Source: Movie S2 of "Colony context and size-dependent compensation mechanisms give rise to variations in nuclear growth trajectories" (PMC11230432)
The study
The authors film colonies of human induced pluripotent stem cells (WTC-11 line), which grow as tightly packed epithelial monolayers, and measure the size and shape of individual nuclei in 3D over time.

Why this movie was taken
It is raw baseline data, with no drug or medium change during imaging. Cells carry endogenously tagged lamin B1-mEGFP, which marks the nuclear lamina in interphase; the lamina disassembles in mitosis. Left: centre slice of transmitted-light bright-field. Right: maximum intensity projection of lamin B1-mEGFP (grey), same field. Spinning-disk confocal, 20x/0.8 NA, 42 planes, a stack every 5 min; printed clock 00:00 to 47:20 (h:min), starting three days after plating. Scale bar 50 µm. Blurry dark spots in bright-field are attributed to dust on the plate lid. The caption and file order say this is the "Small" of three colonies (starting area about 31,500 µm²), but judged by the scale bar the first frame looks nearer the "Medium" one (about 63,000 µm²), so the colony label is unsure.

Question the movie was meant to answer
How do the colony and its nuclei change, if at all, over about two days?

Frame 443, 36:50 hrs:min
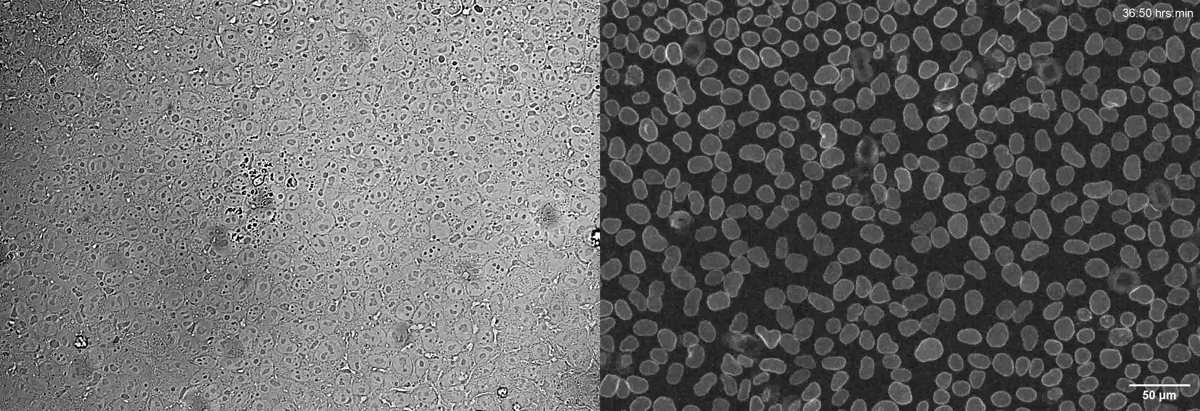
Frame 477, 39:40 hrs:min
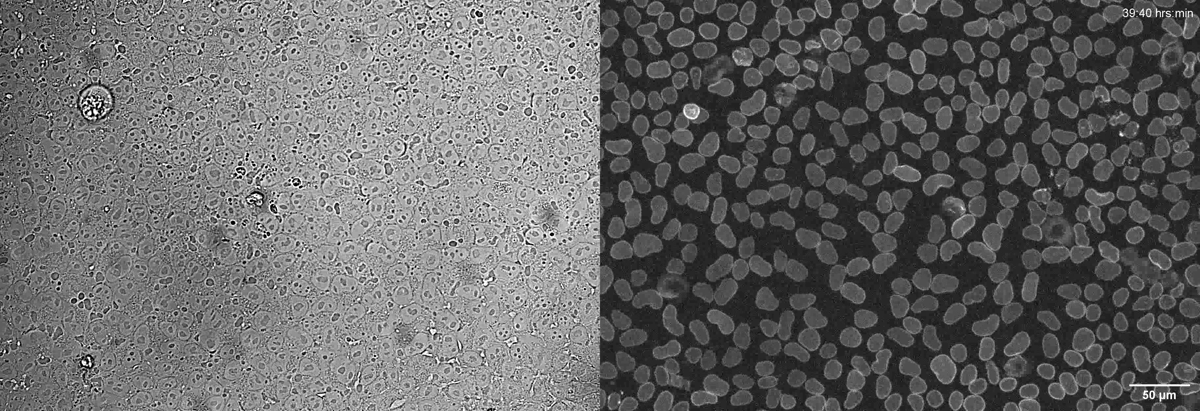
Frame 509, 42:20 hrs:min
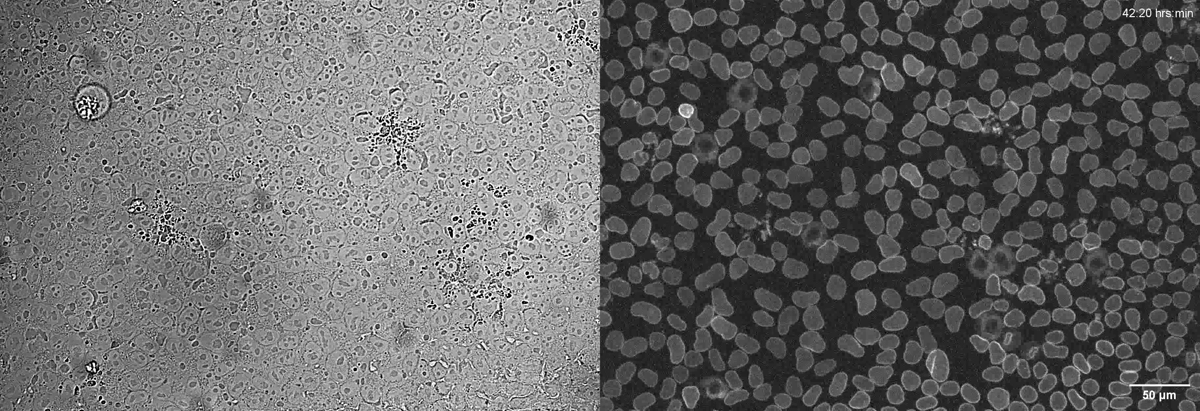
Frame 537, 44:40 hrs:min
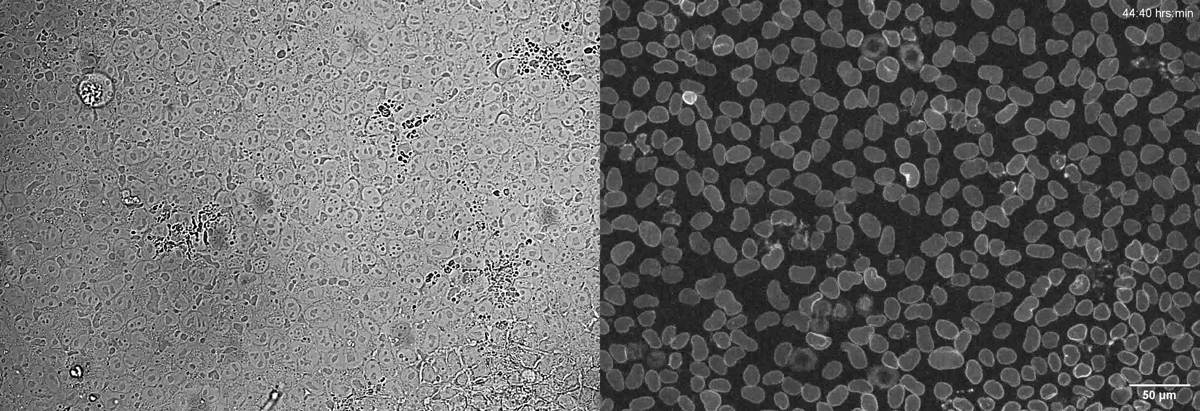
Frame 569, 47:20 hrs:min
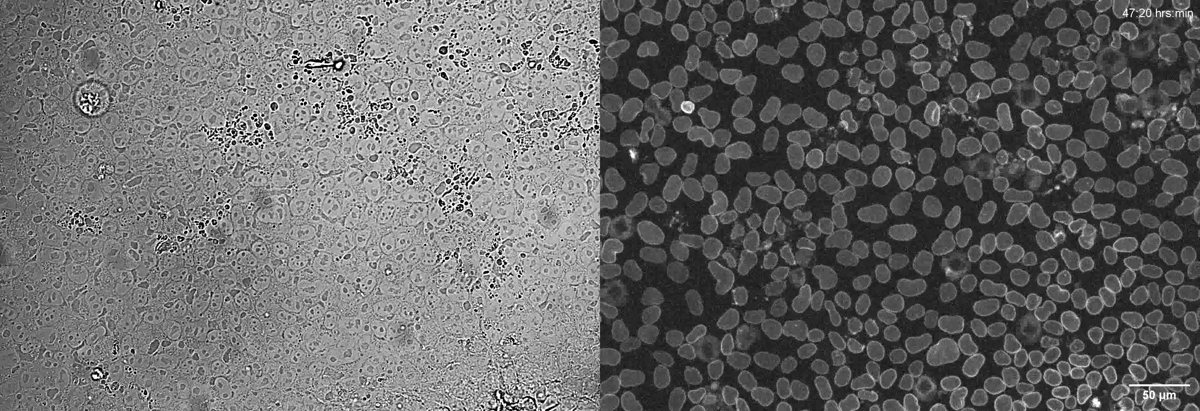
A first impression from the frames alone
A cleft network over 100 µm wide opens within minutes, closes, and dark texture then returns. Seen: from scattered streaks at 44:30, branched clefts form a wide network by 44:40-44:45 and close by about 45:10, leaving a rounded, granular cell. Dark texture reappears at the same border from 46:25 to the end. Smaller clefts surrounded failing or rounding cells at 30:40, 37:05-37:25 and 38:45. No open hole appears between nuclei. Inference: a contractile pulse, perhaps started by one cell, may open spaces along lateral or apical borders over many cells, then relax; recurrence at the same place suggests a locally tense region. A sudden change in sheet height relative to the focal slice could also produce the texture.

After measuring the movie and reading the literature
A crowded stem-cell patch squeezes, cracks and relaxes
In one stem-cell colony, a crowded patch briefly squeezed inward while crack-like bright lines appeared between many cells, then spread out again; two such events each had a collapsing cell nearby, but similar nuclear motion elsewhere had no obvious death, so the death may be coincidental.

What could not be tested comes first. This movie has one bright-field slice, no junction or myosin marker and a frame every five minutes, so it cannot show whether the lines are gaps, what drives them or what comes first. A death-triggered test failed because its detector was invalid, and a control in the Small colony came out against a special link between the nuclear pulse and death.

What is seen is still real. At 44:35-44:45 branched bright outlines spread between cells over about 150 µm at the lower right, and mostly fade by about 45:10. Texture there rises by a third while three other regions hardly change, which excludes a whole-field focus jump. One nucleus crumples at 44:45 and its cell becomes a granular ball. The claimed return at 46:25 looks like coarse dark debris instead.

The authors' height-coloured segmentation, media-8, is of this same colony; raw movies S1 and S2 look swapped. Fifteen nuclei followed through the event shift inward by one to two pixels and lose a few percent of area, then move outward and gain area; their height falls half a micron but recovers within the hour. So the predicted refutation, no inward motion, did not occur. At 38:40-38:55, in the upper left, outlines and a collapsing cell coincide again; fourteen nuclei dip slightly in area, then spread and stay flatter. There the inward motion is field-wide, not local. A third, weaker event at 37:05 shows no dying cell.

In the main movie these two events rank first and second of 3,721 tall-patch windows for dip, rebound and flattening, though the score was devised after seeing them and second and third nearly tie. Run unchanged on Small, the score finds six separate windows of 7.4-8.9; one of four inspected has changing outlines and none a matching collapse. Bright outlines also persist in tall patches at other times, and stronger convergence occurs without a network.

I conclude that a brief squeeze and recoil of a crowded patch is likely in event A and plausible in B; that the lines may be either parted borders or borders made visible by a changed sheet height; and that a trigger by death is an untested coincidence in 2 of 3 events. The source paper excludes dying cells and averages over hours to days. The nearest other paper opened, PMC2777408, shows drug-induced contraction of whole colonies over 12 h. The acquired bright-field z-stacks at 38:45 and 44:40 could settle whether the gaps are real.

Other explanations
1. Ordinary crowding and relaxation of tall patches, outlines and death coincidental (about 45%). For: high scores in Small without a matching event, outlines common in tall areas, stronger convergence at 486-488 with no large network or ball. Against: in the main movie the two cleft events rank first and second of 3,721 windows, by a score designed after seeing them; second and third are nearly tied, 7.4 and 7.3. 2. Local sheet height change showing existing borders in a fixed slice, without gaps (about 45% as the account of the lines; compatible with contraction): networks lie where nuclei are about 6.2-6.4 µm tall against 4.5-4.8 in the middle. 3. Whole-field focus or stage artefact (about 4%): reference boxes steady, nuclei move in the lamin data. 4. Segmentation error (about 10%): few nuclei, heights read from movie colours, compressed video; but the same nuclei were followed and the outlines are separate evidence.

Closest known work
Nearest paper opened apart from the source: PMC2777408 (passages). Same: human pluripotent colonies contract inward. Differs: toxin-induced, whole colony, over 12 h. PMC11230432 (source; passages opened): same cells, height tracks crowding; no clefts or pulses. Abstracts seen in search only, not opened: PMC7810754 (neighbours extrude an apoptotic cell with lamellipodia and actomyosin cables), PMC9499537 (ERK waves from apoptotic cells in human colon monolayers), PMC7349681 (extrusion review), PMC4445457 (contractile pulses in fly). Left as new: a minutes-long, spontaneous, many-cell event with visible outlines and rebound in an hiPSC sheet, on two events. Four searches found no match, which is a thin search.

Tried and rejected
Integer block matching was too coarse for the pulse. The texture-ratio detector found mainly edges and floating cells. The ridge-excess ranking missed A. The persistent-ball detector mixed debris with deaths. Lamin-flow divergence did not single out A. Death-triggered test failed because its detector was invalid. Event C: outlines at 446-449, no dying cell, weak nuclear signal. B one frame later (465) shows no area dip (+1.1%, percentile 47) and A's height loss is ordinary (percentiles 2.5-17). Three high-contraction windows in the main movie (416, 488, 546) had no network like A or B. Selected windows in Small and Large with balls, debris or texture jumps showed no comparable network. One script failed on a missing module.

